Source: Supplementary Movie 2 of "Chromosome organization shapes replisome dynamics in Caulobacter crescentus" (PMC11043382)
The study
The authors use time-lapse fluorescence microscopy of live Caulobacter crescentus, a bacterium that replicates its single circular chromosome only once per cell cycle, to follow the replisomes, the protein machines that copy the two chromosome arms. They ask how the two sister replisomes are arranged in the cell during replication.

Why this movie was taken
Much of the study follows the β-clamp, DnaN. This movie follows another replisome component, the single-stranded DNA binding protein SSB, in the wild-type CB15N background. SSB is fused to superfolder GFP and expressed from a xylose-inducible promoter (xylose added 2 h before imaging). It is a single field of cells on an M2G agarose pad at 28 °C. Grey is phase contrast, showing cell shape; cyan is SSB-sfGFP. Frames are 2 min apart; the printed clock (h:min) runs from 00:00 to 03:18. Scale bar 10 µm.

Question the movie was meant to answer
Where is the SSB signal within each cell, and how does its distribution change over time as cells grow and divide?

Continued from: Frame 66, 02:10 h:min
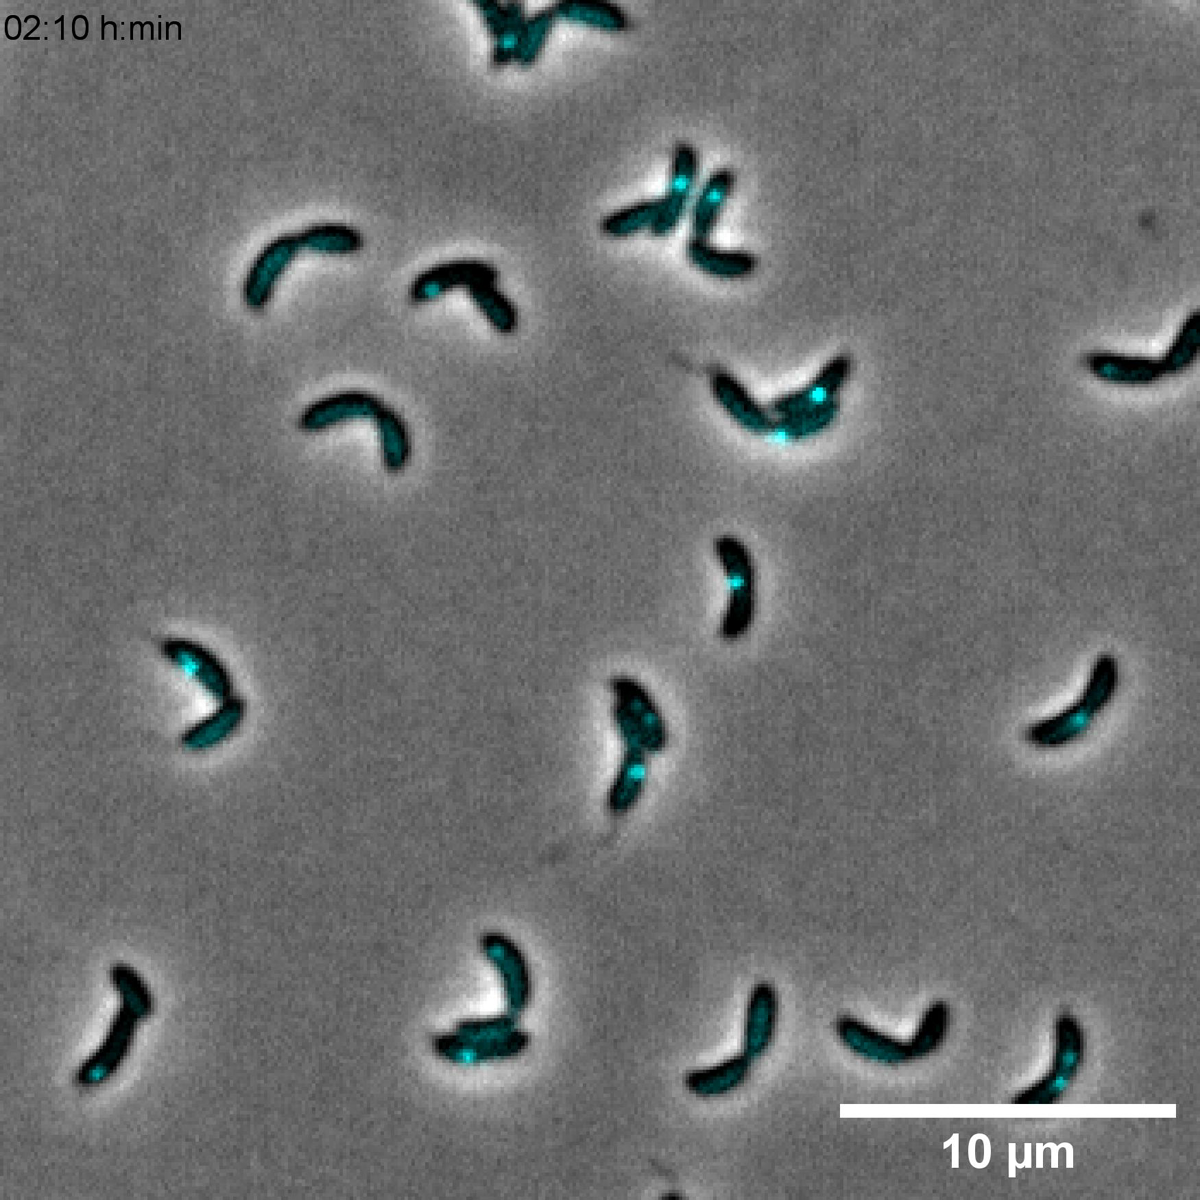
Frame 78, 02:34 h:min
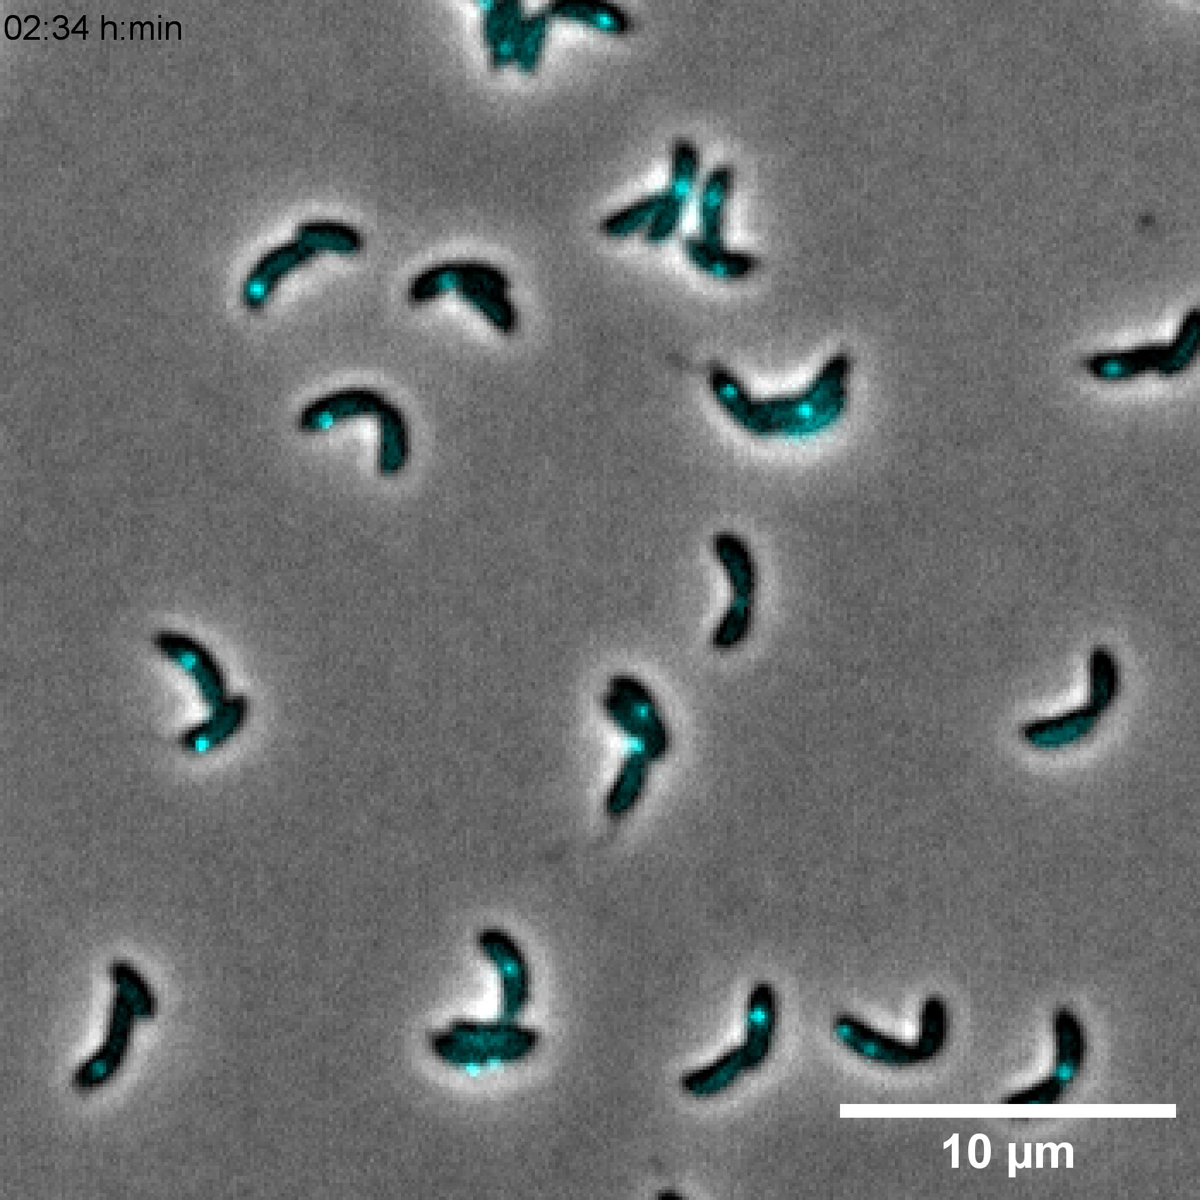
The cells that finished copying near 02:00 now restart replication, again in one half only. The upper-left cell gathers SSB at one outer pole from about 02:14, one bottom constricting cell from 02:16, the lower neighbour by 02:22 and the other bottom cell by 02:28, about 10 to 25 min after their forks dispersed. In each, this is the end where the previous focus began, so the restarting half probably owns the old, stalked pole. The halves still touch, and phase contrast cannot show whether the septum has closed. In the left stalked cell, the swarmer half gains a focus by 02:16, only some 15 min after its sibling, so the G1 delay varies.

Other forks finish. The right-hand cell's focus dims at 02:18 and 02:24 but recovers, then is lost at 02:34, leaving diffuse SSB mostly in one half, as if the septum already limits exchange. In the stalked cell that finished first, a stalked-pole focus appears at 02:14, before the previous round's focus near the junction disappears by 02:20 and the adjacent body brightens. A new round can thus probably start in one half before the other releases its SSB. The isolated cell's focus splits in two at 02:24, rejoins, and is only faint beside the emerging constriction at 02:34, so it may be nearing termination.

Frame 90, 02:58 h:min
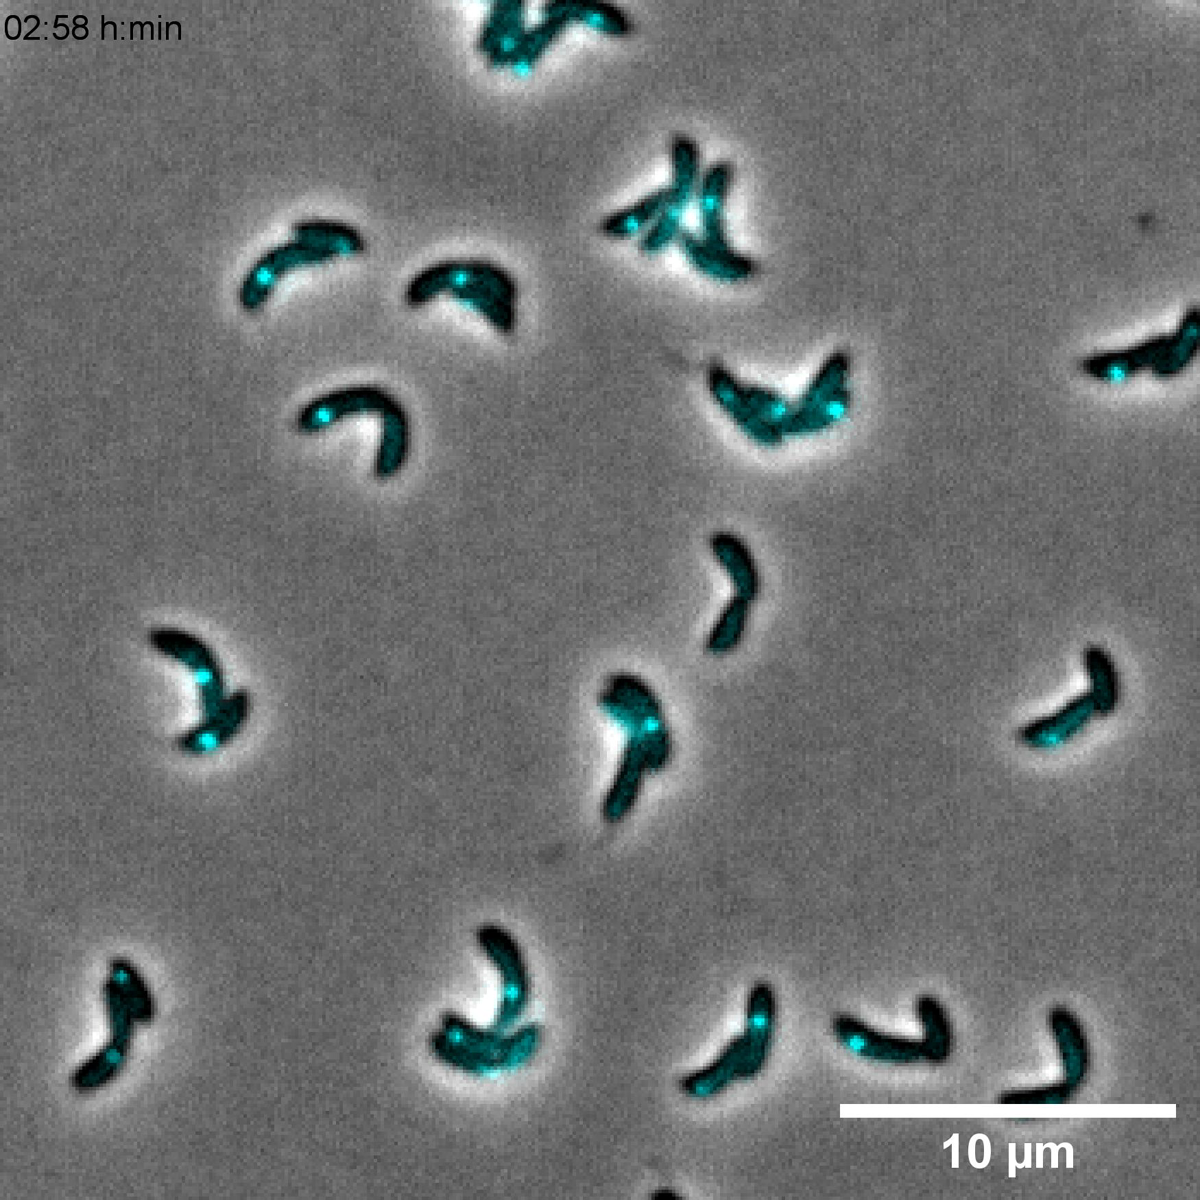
The isolated cell appears to complete one full round of replication. Its SSB gathers once more into a focus just across the constriction from 02:36 to 02:42, then disperses by 02:44 and stays diffuse as the constriction deepens. Its first focus appeared at about 01:00, so copying took roughly 100 min. The long stalked cell's second-round focus, begun at 00:52, likewise crosses the junction and disperses by 02:40, after about 108 min. The cell at the bottom right also carries its focus toward the other half before losing it by 02:48, probably as its forks meet.

The right-hand cell restarts fastest: SSB forms a focus at the outer pole of its brighter half at 02:40, only about 6 min after dispersing. Delayed siblings also start. One bottom cell's second half gains an outer-pole focus at 02:44, about 28 min after its sibling; the lower-left cell's upper half has a faint one from 02:48, an hour after its sibling, and the upper-left cell's second half has one at 02:58. This is consistent with swarmer halves leaving G1 after different delays.

The neighbouring bottom cell, only minutes into its new round, shows two foci at 02:34 but one by 02:36, probably sister forks coming together again.

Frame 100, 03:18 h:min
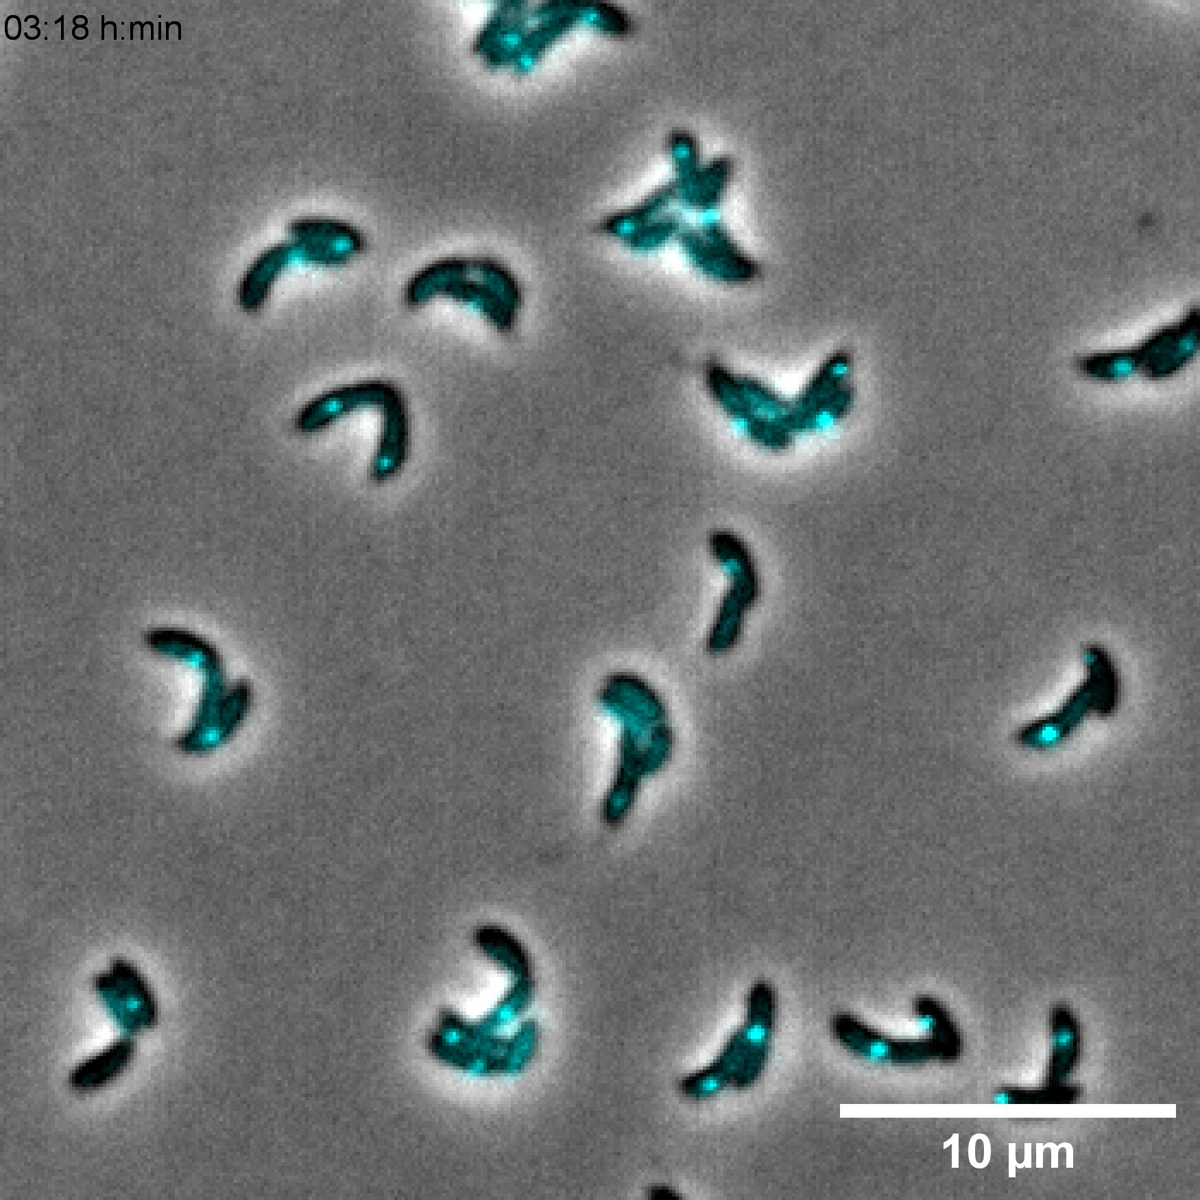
Both halves of several dividing cells are now replicating, because the delayed siblings start their own round. In the upper-left cell, the second half's new focus stays clear near its outer pole. Its lower neighbour's second half follows by 03:08, roughly 45 min after its sibling, and the right-hand cell's other half gains a small polar focus only at 03:18. The bottom-right cell starts at the pole of its upper half at 03:14 and shows one at its lower half's outer pole by 03:16, although the scale bar partly hides that half. This fits swarmer halves leaving a G1 block of variable length, with forks assembling at pole-anchored origins. Meanwhile, the older focus in the upper-left cell moves to beside the junction, as forks progress.

The isolated cell, diffuse since 02:44, forms a focus near one outer pole at 03:02, at the same end as its first focus and only in one half. Its return strengthens the reading that the earlier loss ended one round.

The arched cell beside the upper-left cell keeps a bright focus in its upper half at 03:08, then loses it by 03:10 as that body brightens, about 90 min after it first appeared, so these forks have probably met. A smaller focus in its other half remains at 03:14. The movie ends too soon to exclude a temporary loss.

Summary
Each Caulobacter cell gathers SSB onto the single-stranded DNA at its replication forks and returns it to the cytoplasm when copying stops. Foci in previously diffuse cells first appear near a pole, as expected from pole-anchored origins, then usually move inward as the cell grows. The isolated short cell shows a nearly complete cycle: diffuse until about 01:00, a polar focus that is clear by 01:10, SSB just across the constriction from 02:36, and diffuse again from 02:44. Copying therefore took roughly 100 min, close to the 90 min usually given for S phase (PMC2714070), and a new focus appeared in one half at 03:02. Other cells repeat this out of phase, releasing SSB at about 00:16, 00:38, 01:24, 01:32, 01:58 to 02:06 and 02:34, often before their halves separate. One half, stalked where a stalk is visible, then usually restarts within about 6 to 28 min. Its sibling usually follows later, consistent with the known CtrA block in swarmer cells. By 03:18 both halves of several pairs are replicating.

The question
SSB is diffuse before and after replication. During replication it forms one focus or a few, starting near a pole, moving inward, and often ending near or just across the constriction. The movie answers this clearly for overall position: compare the isolated cell at 00:52 (diffuse), 01:44 (focus moving inward), 02:38 (focus beside the constriction) and 03:18 (focus near one pole, in one half). It answers only partly how sister forks are arranged. Two foci become one, sometimes brighter, at 00:48, 01:04 and 02:36, which favours repeated separation and re-merging. However, one marker cannot tell which fork is which, and foci can leave focus or fade briefly, as at 01:08 and 01:32. Mean cell signal also falls by about two thirds to 01:12 and then largely recovers, perhaps bleaching and dilution followed by SSB accumulation, so brightness should be compared only between nearby times. Crowded late clusters are ambiguous.

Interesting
1. Siblings restart at different times, with most delays from about 15 to 60 min. The swarmer G1 block may vary in length, perhaps with CtrA clearance. One stalked pole restarts at 02:14, before the old focus near the junction disperses by 02:20. I am fairly confident of the asymmetry, less of its cause. Imaging an origin marker and a CtrA reporter together would test it.

2. Some foci cross into the other half before dispersing (left stalked cell, 01:18 to 01:30; isolated cell, 02:36 to 02:42; bottom-right cell, about 02:46). Forks may follow a terminus displaced from the division plane, although the terminus usually lies with the Z-ring (PMC7188993), or the DNA may be pulled across. Confidence is moderate. Labelling the terminus and FtsZ, and repeating this in cells lacking the DNA translocase FtsK's activity, would help.

3. Released SSB sometimes stays in one half (long stalked cell, 00:38; right-hand cell, 02:34) and sometimes spreads through both (left stalked cell, 01:32). Septum closure may therefore come before fork convergence in some cells and after it in others, trapping the SSB pool unequally and perhaps affecting the next round. Confidence is moderate for trapping and low for an effect. Photobleaching one half would test closure; titrating SSB at its native promoter would test the effect.

